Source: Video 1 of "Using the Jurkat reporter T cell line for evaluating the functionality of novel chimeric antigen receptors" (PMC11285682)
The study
The authors put new chimeric antigen receptors (CARs), with a spacer derived from SIRPα, into human Jurkat T cells carrying fluorescent reporter genes, and test the receptors' expression, signalling and killing of target cells.

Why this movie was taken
To follow reporter activity over time in live coculture. Jurkat reporter cells, most likely carrying the CD19-targeting receptor FiCAR1, were attached to a poly-L-lysine-coated plate, and CD19-positive Nalm-6 leukaemia B cells were added. The Jurkat cells contain an eGFP reporter driven by the transcription factor NFAT; Nalm-6 cells are not described as having a fluorescent marker. Cell-IQ imaging, one picture every 5 min for about 22 h; single fluorescence view, no clock or scale bar. The file may not cover the whole period. Some frames carry an analysis overlay: green marks detected signal, yellow numbers label detected objects, and the text gives area, intensity and cell count. Unsure: the exact condition, as a mock-transduced control was also imaged.

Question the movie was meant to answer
Does NFAT reporter fluorescence change during coculture with target cells, and if so, when and in how many cells?

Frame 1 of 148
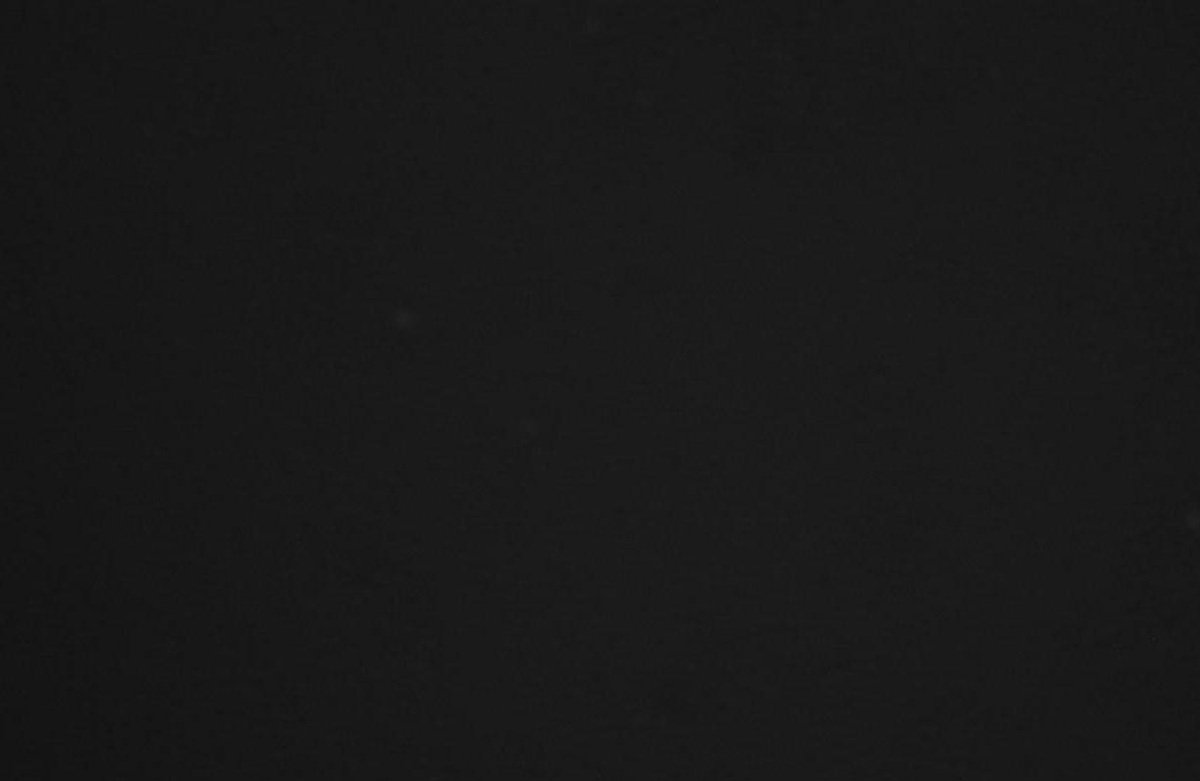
The system is a coculture of two lymphoid lines: Jurkat T cells held to the plate by poly-L-lysine, probably carrying the CD19-targeting receptor FiCAR1, and Nalm-6 leukaemia B cells displaying CD19. In T cells generally, a CAR clustered by its antigen signals through its CD3ζ tail to ZAP-70 and PLCγ1. Calcium released from stores, then entering from outside, activates calcineurin, which dephosphorylates NFAT so that it moves into the nucleus. Here NFAT would switch on eGFP. Calcium rises within minutes, but eGFP must be transcribed, translated, folded and oxidised before it fluoresces, so the reporter should lag contact by an hour or more. Because eGFP is stable, it records accumulated NFAT activity rather than moment-to-moment signalling.

At the start the Jurkat population is essentially silent: only three or so faint, cell-like spots rise above background even after strong brightening. Those few cells may have leaky or earlier reporter expression, though autofluorescent dying cells could look the same. Unlit Jurkat cells and unlabelled Nalm-6 cells are invisible in this channel, so darkness reports little eGFP, not absent cells, and contacts cannot be seen. The experiment now asks whether CD19 engagement turns the reporter on, when, and in how many cells.

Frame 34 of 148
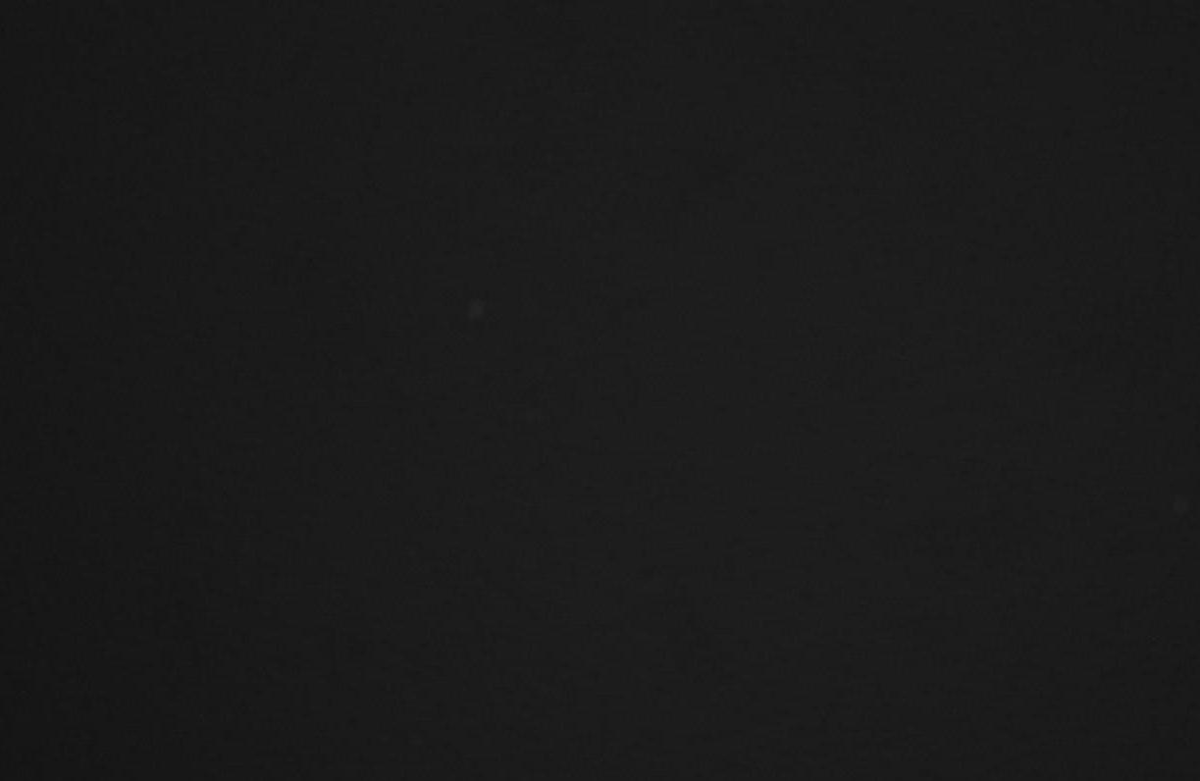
The coculture mounts a weak, patchy NFAT response that builds and then holds. From a nearly silent start with a handful of spots, cell-sized faint spots multiply to roughly 25 by about frame 19 and stay near that number through frame 33, gathered in loose, shifting groups while most of the field stays dark. Jurkat cells touching Nalm-6 cells in such groups could have their CARs engaged by CD19 and accumulate eGFP. The partners are unlabelled, however, so contact is inferred. One compact spot is two to three times brighter over background than most and grows brighter; it could be a strong responder or an autofluorescent dying cell. The background meanwhile declines by about a fifth, probably because fluorescent medium bleaches, which makes dim cells easier to see but cannot create new ones.

The current frame does not continue this course. The groups are gone, two or three spots lie much as at the start, and the background is brighter than in frame 1. Stable eGFP should not vanish from many cells together, so this is most simply an earlier time point of the same field shown out of order, not reporter loss. Frame number therefore does not equal coculture time.

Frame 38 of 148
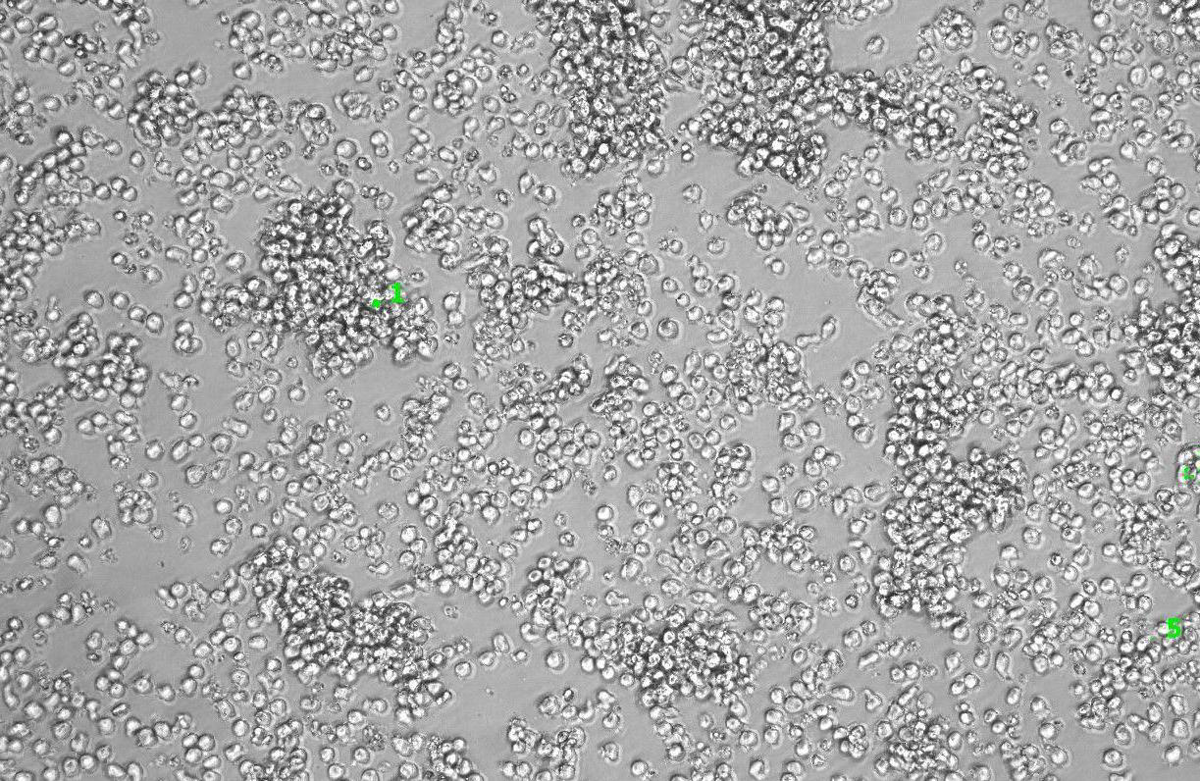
Abundant cell contact coexists here with almost no reporter output. The view switches to transmitted light of the same field, revealing a plate dense with rounded lymphoid cells, many packed into large clumps and others single or in small groups. The main detected signals sit exactly where the two faint spots lay in dark frame 36, so the two views can be read together: one fluorescent cell lies at the edge of a clump, where CAR could plausibly meet CD19, and the other near the field's margin. Jurkat and Nalm-6 cells look alike, however, and both lines can aggregate with their own kind, so clumping alone does not prove recognition.

So few positives probably reflect the delay before eGFP accumulates, but weak CAR expression or the mock condition would look the same. In the preceding dark frames, the brightest cell shifted several cell widths, then settled, while the one at the margin moved much less; it was probably loosely held and carried. Their background declines smoothly through frame 37 to the level of frame 1, which places these four frames at the very start of the recording. Some grainy, shrunken cells may be dying, with no killer identifiable.

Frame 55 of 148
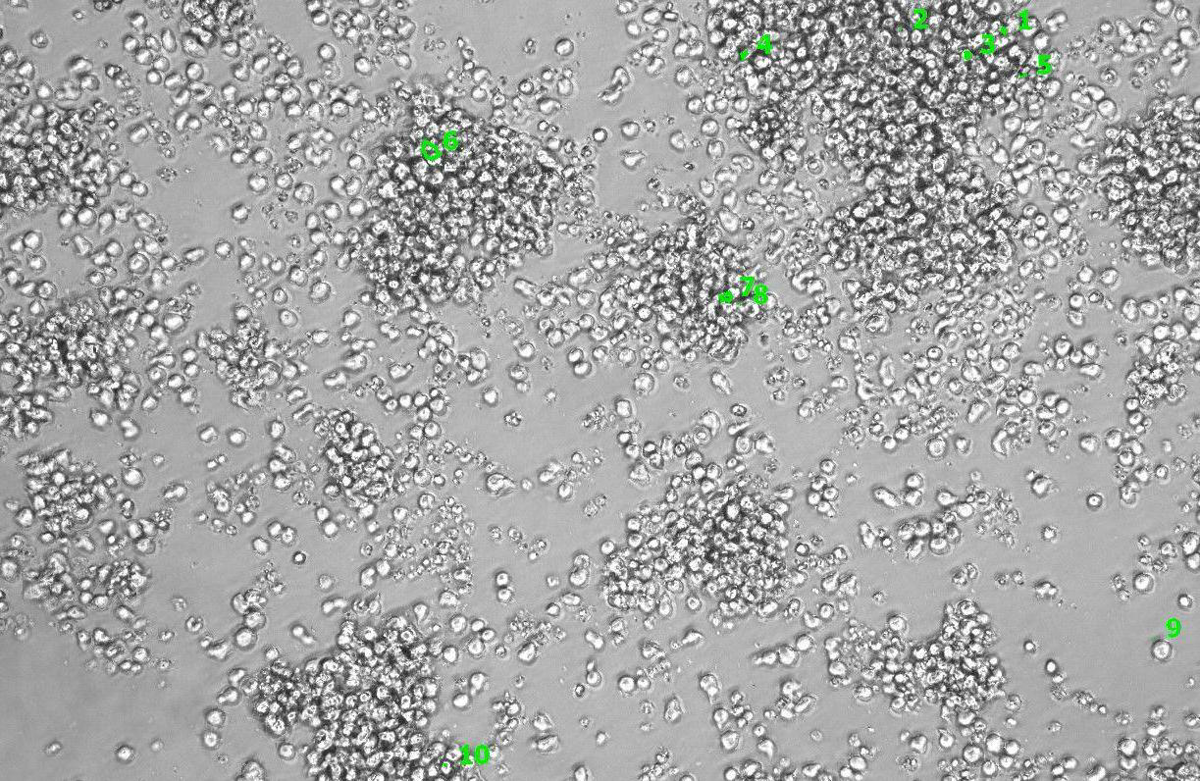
The coculture is drawing together into cohesive aggregates, and NFAT reporter output rises within them. Scattered cells and irregular clumps compact into rounder, denser masses: two clumps at the top edge merge early, open plate widens between masses, and a rounded clump on the right finally joins this larger neighbour. Clumps moving as units suggests that many cells are only loosely held by poly-L-lysine. Adhesion through LFA-1 and ICAM-1, which T-cell activation strengthens in other systems, probably helps, but both lines can also aggregate without antigen.

Detected signals fluctuate between two and about fourteen and end at ten, but they follow the same cells as the earlier dark series, which is more sensitive. There, faint cell-sized spots grow from one or two at the time point of frame 38 to about 25 at that of frame 55. Of those 25, 23 lie in aggregates covering only a fifth of the area. This fits CAR–CD19 contact followed by delayed eGFP accumulation. Still, aggregates are several cells thick and hold many more cells per area than the open plate, so packing explains part of this bias, and background activation in mock cells remains possible. Responders remain a small minority, and no killing can be assigned. If the 37-frame dark series covers the stated 22 hours, this interval lasts about ten hours.

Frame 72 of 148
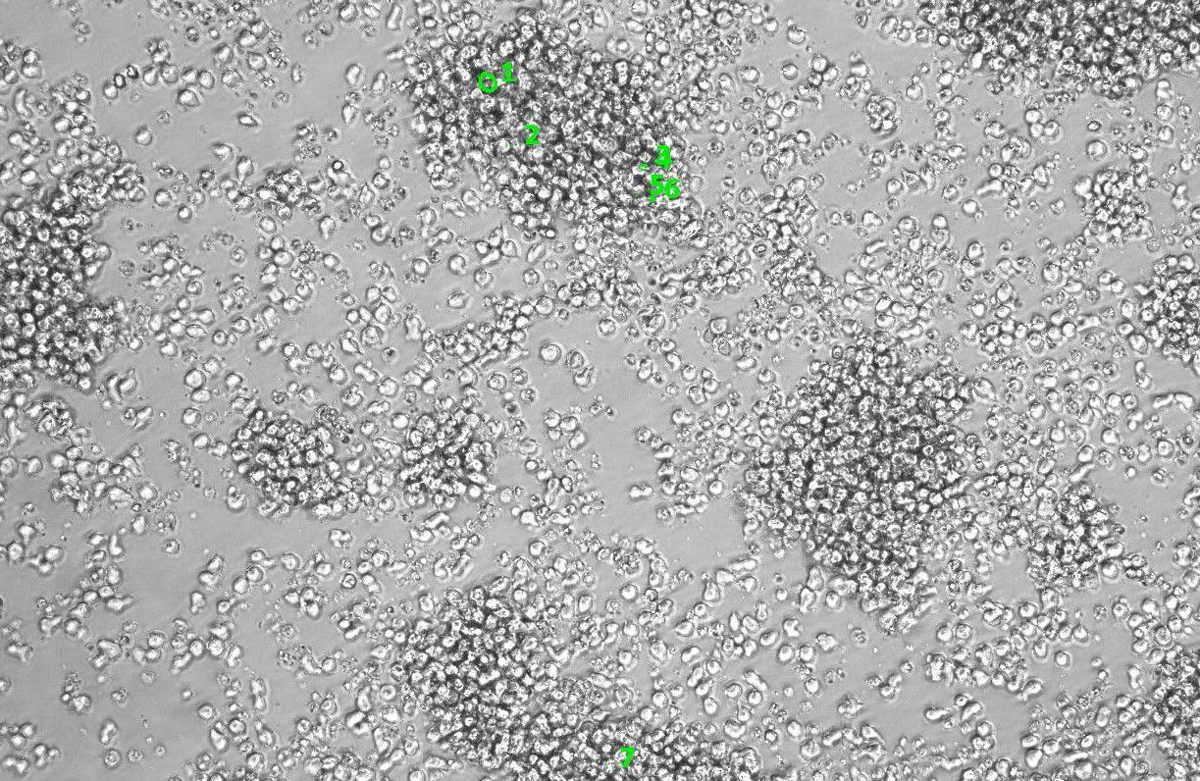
The coculture keeps coarsening by fusion, while NFAT reporter output holds at the level already reached. In the upper centre, the two neighbouring clumps joined first, then rounded, stretched and compacted again. On the lower right, separate clumps met, formed an elongated mass and drew into one rounder aggregate. Fusion followed by rounding suggests many weak cell–cell adhesions rearranging to maximise contact, with the clumps drifting freely rather than held by poly-L-lysine.

Detections swing between about four and a dozen and end at seven, so the label count flickers as dim cells cross the detection limit or leave focus in thick clumps. In the matching dark frames the faint spots stay at about 20 to 30, so the earlier gain is kept, as stable eGFP should be, but few new responders are added. Roughly three quarters still lie in aggregates, with a few more now outside them.

One larger signal stays with the upper-central aggregate throughout, as a stable eGFP-filled cell would, or a dying autofluorescent one. That aggregate holds six of the seven final signals, some probably inherited through fusion. The similarly large lower-right mass has none at the end, but carried one or two shortly before, so the aggregates differ in degree rather than as responders and non-responders. CD19-driven activation remains undemonstrated.

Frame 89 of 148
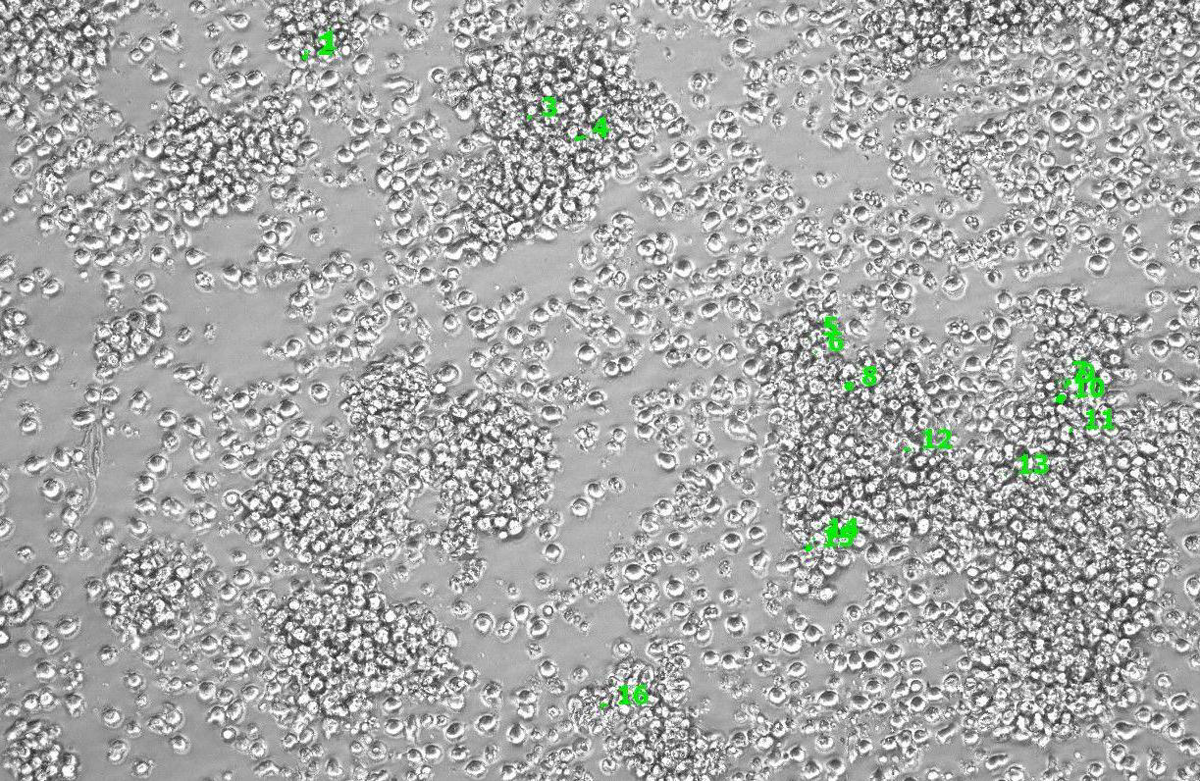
A fresh coculture now builds both contacts and reporter output. The first two frames still belong to the previous field and show its earliest state, before the scenes of frame 38, with small clumps and only two or three signals. The view then changes to an almost even lawn of single cells, another field and perhaps the other condition. The aggregates did not disperse. In the new field the cells sort into small patches that thicken and fuse, leaving broad masses on the right; aggregates grow from a few per cent of the area to about a fifth.

NFAT reporter detections climb as the clumps form, from two to about five, then eight to ten, then sixteen or seventeen. This rise is sustained over several frames, as expected if CAR–CD19 contacts sustain calcineurin–NFAT signalling and eGFP accumulates. At the end about twelve labels lie in the right-hand masses, with a few in the upper-central one. Clumps on the left have none now, though one or two were marked there briefly, so aggregation favours detection but does not guarantee it. CAR level or local target numbers may decide who responds. Some paired labels may be one cell, and crowding could concentrate responders.

Nothing identifies which field, if either, is the mock control.

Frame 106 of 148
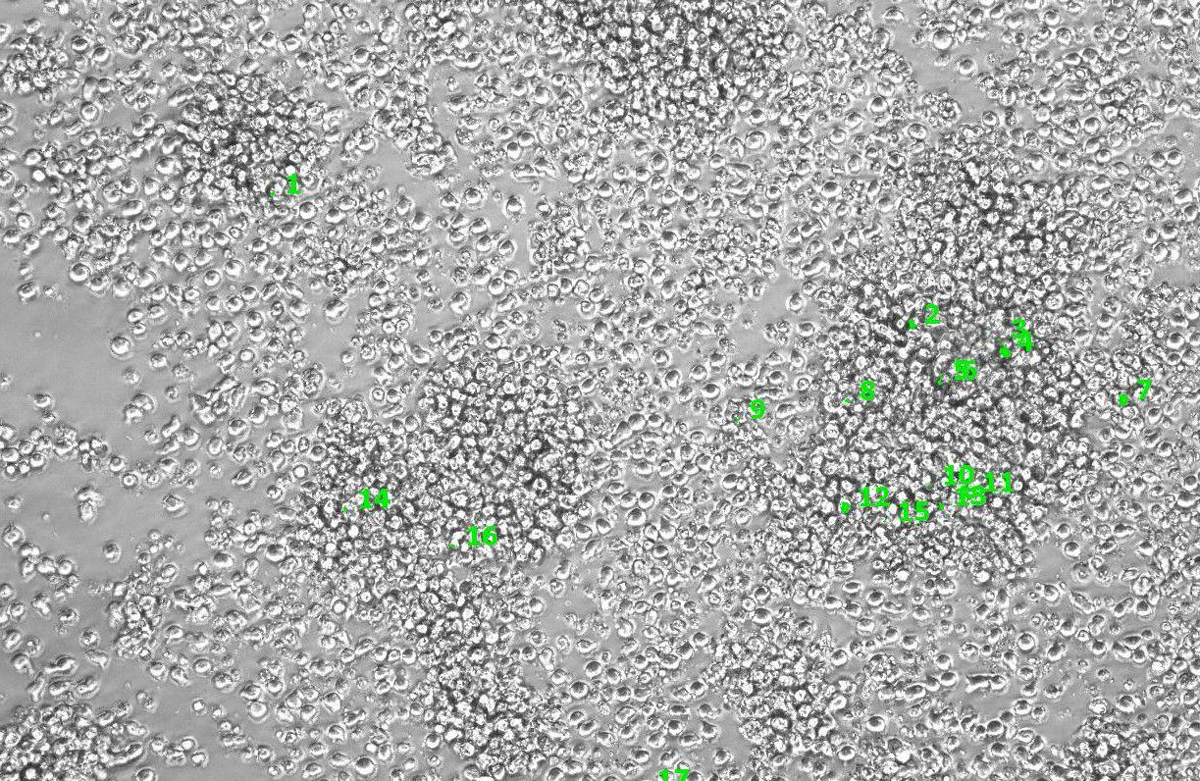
The coculture holds a low, patchy level of NFAT reporter output without clearly adding responders, so the rise I described earlier has levelled off. Detections swing between about seven and twenty, sometimes halving from one frame to the next, and end at seventeen, against sixteen before. Because eGFP is stable, continued recruitment of CAR-engaged Jurkat cells should push the count up, and such dips cannot be real losses. Perhaps few cells reach the NFAT threshold, and many positives hover near the detection limit or are masked in thick clumps; repeated labels also inflate the count.

The right-hand lobes fuse into one rounded mass, which later loosens and extends upward while still holding most signals. The upper-central mass keeps a few signals for much of the interval. The left-central mass, unlabelled at first, carries one or two dim signals from midway on. That weakens my contrast between responding and silent clumps, though these are near threshold.

Single cells increasingly fill the plate between clumps, probably by shedding and drift, with division possible. The lawn shows no obvious thinning from killing, but Nalm-6 loss could be hidden among unlabelled cells.

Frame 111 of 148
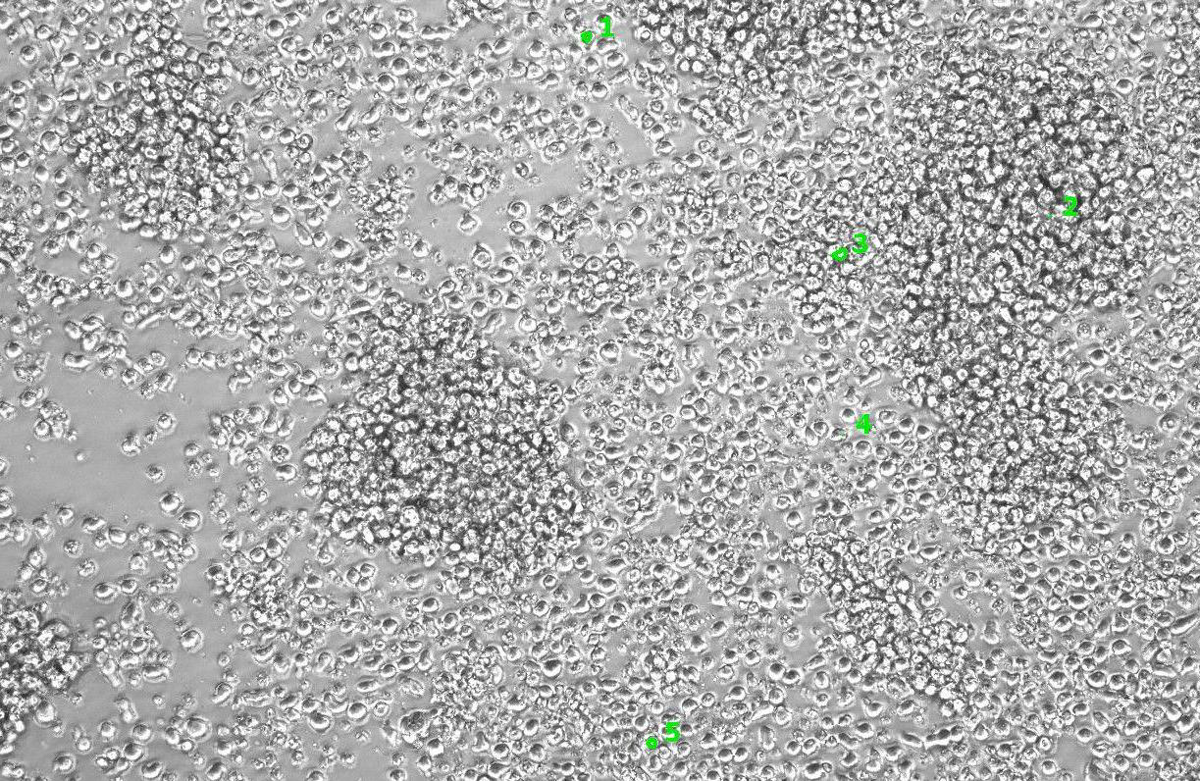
The coculture keeps remodelling its clumps while detectable NFAT reporter output falls to the few strongest cells. Detections drop from seventeen to seven in a single step, then vary between five and nine and end at five. Similar one-frame dips occurred before and recovered; this one lasts for all five frames. Calcineurin–NFAT shutdown would stop new synthesis, but stable eGFP could not disappear from so many cells so quickly. More probably, dim Jurkat cells slipped below threshold or out of focus as the thick masses rearranged. Rupture of dying cells could release eGFP, though no wave of death is visible.

Two stronger signals persist: one in the sparse lawn near the lower edge, and one that starts on the flank of the right-hand mass and ends in a small clump beside it. They behave like eGFP-filled cells, or autofluorescent dying ones, and show that signal need not stay within a large aggregate.

The left-central mass draws in its trailing tail and rounds up, as cohesive cells would, while the right-hand mass stretches upward. The sustained rise I described earlier is now weaker evidence of activation, since many of those detections were probably marginal.

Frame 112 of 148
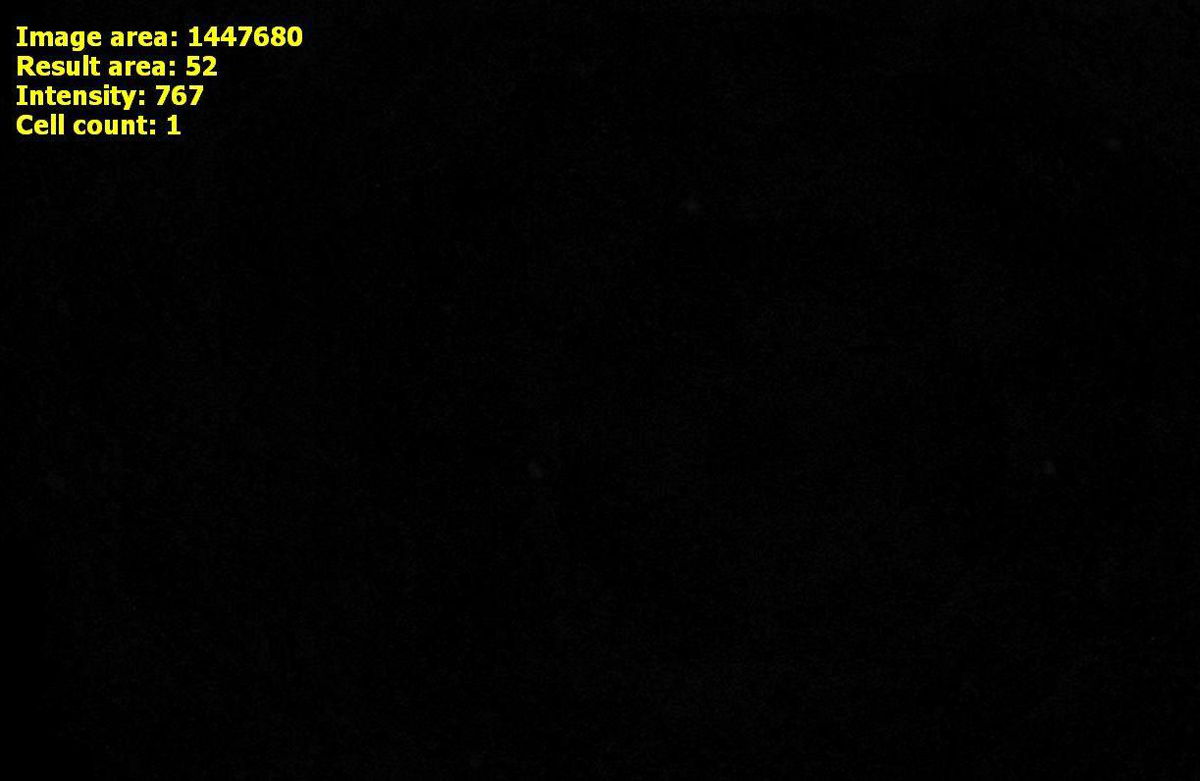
The reporter population here is almost silent: only one object passes detection, and about four faint, cell-sized spots sit barely above background. None of them lies where the two strongest signals were one frame earlier, beside the right-hand mass and in the lower lawn. Switching off NFAT would only stop new eGFP synthesis, and stable eGFP could not leave those cells in one step, so this is most likely another field, well or time point viewed by fluorescence, not a collapse of signalling. The clumps cannot be followed in this view, and contact with Nalm-6 cells is unknown.

The detected area, 52 of about 1.45 million pixels, is probably smaller than one whole lymphocyte at this magnification. It may be the brightest part of a weakly positive Jurkat cell, or autofluorescent debris. This gives a low baseline: basal NFAT activity is too weak to detect in nearly all cells, as expected before eGFP accumulates or in a mock control. Later counts should be compared with this level, not with the previous sequence.

